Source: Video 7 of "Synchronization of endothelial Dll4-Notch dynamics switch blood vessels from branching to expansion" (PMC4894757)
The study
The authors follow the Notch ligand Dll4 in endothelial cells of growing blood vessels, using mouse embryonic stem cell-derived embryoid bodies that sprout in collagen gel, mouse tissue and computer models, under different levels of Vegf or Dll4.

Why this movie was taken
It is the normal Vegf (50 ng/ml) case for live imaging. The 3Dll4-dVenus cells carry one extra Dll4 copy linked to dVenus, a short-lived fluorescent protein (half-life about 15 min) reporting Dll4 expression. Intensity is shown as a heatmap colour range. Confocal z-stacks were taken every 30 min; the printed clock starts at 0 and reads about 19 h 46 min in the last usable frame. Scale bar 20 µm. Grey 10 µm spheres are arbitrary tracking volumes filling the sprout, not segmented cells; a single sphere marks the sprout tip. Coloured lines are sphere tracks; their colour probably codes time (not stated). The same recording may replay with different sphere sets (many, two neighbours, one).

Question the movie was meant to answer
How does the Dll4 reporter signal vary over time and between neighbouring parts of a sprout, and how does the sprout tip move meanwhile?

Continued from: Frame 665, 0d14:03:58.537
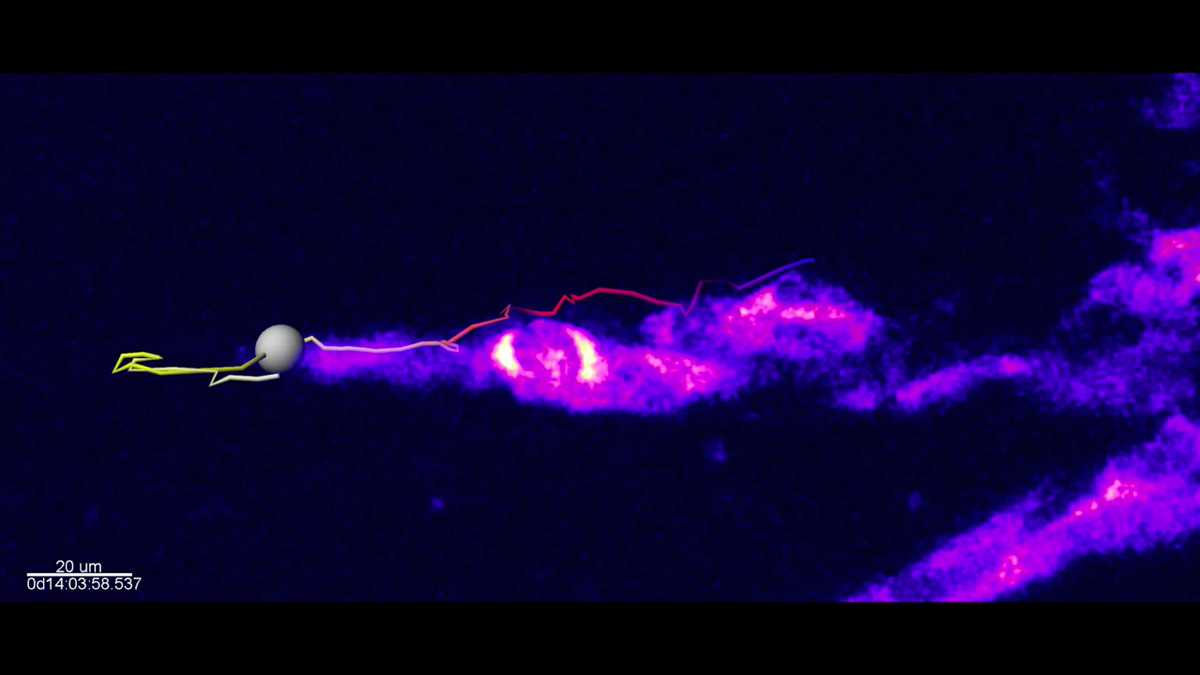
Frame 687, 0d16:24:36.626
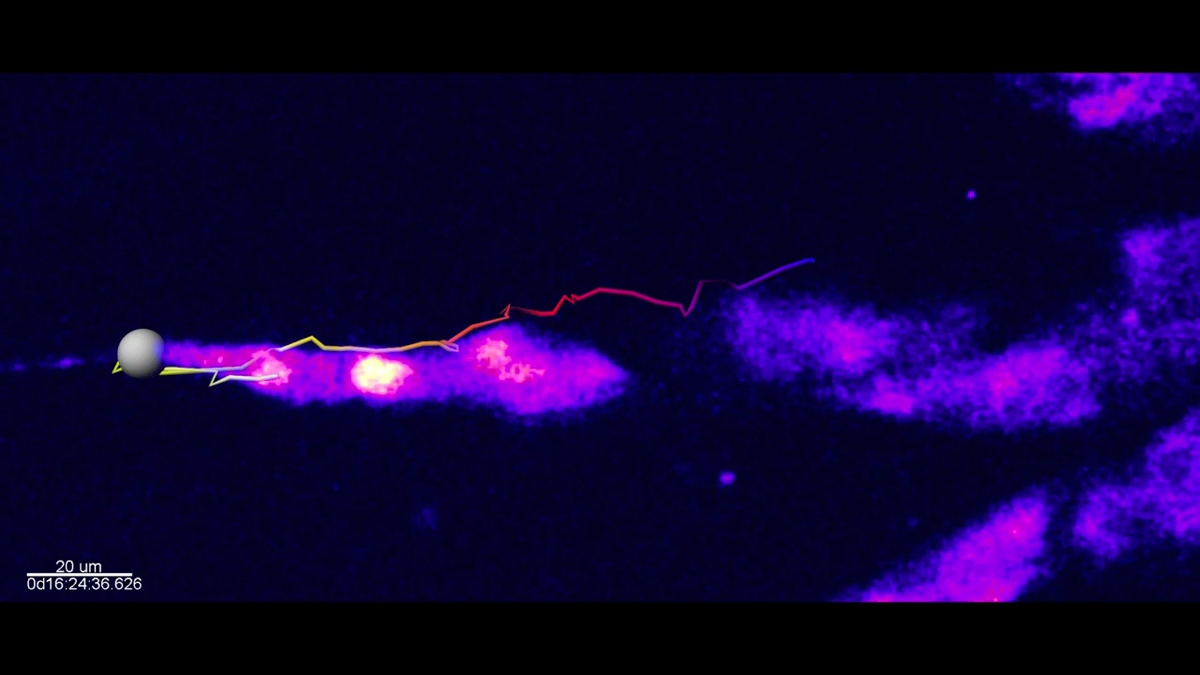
The tip surges by stretching the leading mass, then slips back, while the high-Dll4 patches are carried forward and thin out to one compact spot. It gains about 33 µm by 15 h 44 min, mostly between 14 h 44 min and 15 h 24 min, then loses about 6 µm. The mass's rear moves forward almost 20 µm by 15 h 24 min and then nearly stops. A thin process still lengthens ahead as the tip slips, so protrusion and tip movement are partly uncoupled.

The two dVenus arcs move forward and apart, weakening the last note's picture of a hotspot fixed in the gel and its small-lumen reading. The front arc becomes a spot about 46 µm behind the tip that stays strong while its neighbours dim, perhaps one high-Dll4 cell under Notch feedback, or crowded cytoplasm.

The shaft behind dims and blurs as a gap opens to about 18 µm, suggesting a stretched connection, though softer focus contributes. A basal mass enters its strand through a narrow neck, supporting cell-body following. The lower sprout's gap reopens by 15 h 24 min.

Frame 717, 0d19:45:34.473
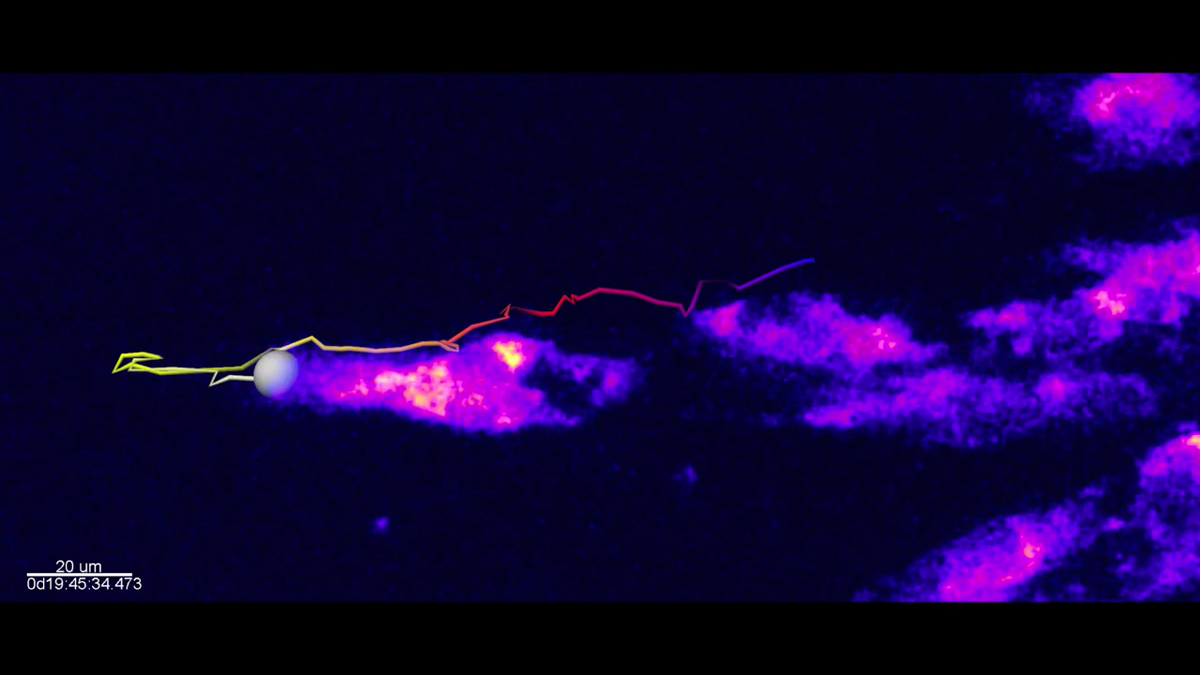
The front pulls back toward its high-Dll4 zone, shortening the leading mass. The tip slips and recovers until 17 h 24 min, then withdraws about 27 µm by the end, while the rear of the mass stays nearly still from 18 h 05 min to 19 h 25 min. The mass shortens by about 20 µm over the retreat, then lengthens slightly, so the front collapses toward tissue that holds its place. Loss of forward adhesion or continued cell contraction could cause this.

The compact spot fades by 18 h 05 min as dVenus strengthens farther back. The patch about 9 µm behind the tip at 18 h 45 min is not a new hotspot: it lay about 25 µm behind the tip until 17 h 45 min, kept its place in the gel as the tip came back to it, and brightened modestly before a broad rear zone dominates. Notch-driven switching could contribute, but crowding could also concentrate reporter.

The rear splits into prongs that later border a low-signal space, favouring a gap between cell extensions over an established lumen. The gap to the shaft widens to about 35 µm, then narrows to about 9 to 12 µm, as cells shift and the shaft separates into two strands.

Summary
Vegf raises Dll4 in endothelial cells, and in other work Dll4 activates Notch in neighbours, lowering their Vegf response and their Dll4 (PMC4961802). Here a sprout invades collagen over one 19 h 46 min recording, sampled about every 20 min and shown once unmarked and three times with tracking spheres. Its tip advances about 134 µm by 15 h 44 min in bursts and pauses, with fast pushes at 13 to 14 h and 14 h 44 min to 15 h 24 min, then retreats about 30 µm by the end. Two spheres behind the tip follow the same course, but the bright tissue does not always follow them. A hotspot stays within about 4 µm of one place from 10 h 20 min to 13 h 44 min as the tip moves on by 28 µm, and the patches barely shift as the tip first retracts. The front therefore partly extends from, and collapses toward, cells that hold their place.

Dll4 expression rises and falls throughout. The dVenus signal is strong behind the tip at the start, weak by 2 h, back by 3 h 41 min, low from 5 h 41 min to about 6 h 40 min, high at 9 to 11 h 40 min, dim at 12 h 24 min, and highest at 14 h 24 min to 15 h 24 min. It fades by 18 h and partly recovers behind the retreating front. Hotspots move, split and re-form, while cell bodies probably stream forward from the base.

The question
The movie answers this partly. Dll4 expression fluctuates over hours, and neighbouring parts are often out of step: a single hotspot sits well behind the tip at 6 h 41 min, patches are spread through the leading mass at 16 h 24 min, and a broad rear zone dominates at 19 h 45 min. The unmarked and single-sphere passes show this best, along with the tip's stop-and-go advance and reversal. High signal near the tip accompanies both stalling and advance, so no simple link between Dll4 and speed appears. Without cell borders, true alternation between neighbours cannot be separated from cell movement, thickness or focus, and nothing here tests whether Notch causes the changes.

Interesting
1. The tip retreats after 17 h 24 min by about 27 µm while the bright patches behind it at first shift by 4 µm or less. Its leading process may be losing adhesion or contracting, or the sprout may have overstretched. The retreat is clear; its cause is unknown. Traction imaging, or timed Notch or myosin inhibition, could test it.

2. Both sprouts sometimes dim or brighten together, as in the low spell from 5 h 41 min and the rise after 13 h, yet move independently. Shared Vegf input could synchronise Dll4, but fine detail also softens in both sprouts during the low spell, so focus is an equally good explanation and confidence is low. A constitutive second fluorophore would correct for focus; Vegf pulses would test the input.

3. Basal masses seem to squeeze into thin strands that then thicken (10 to 16 h), and gaps open and close between the leading mass and shaft. Cell bodies may be following their own leading processes past low-Dll4 or stretched neighbours; in other work, endothelial cells in sprouts change places and overtake one another (PMC4961802). Confidence is moderate for the movement and low for what fills the gaps. Nuclear and VE-cadherin labels would show both.

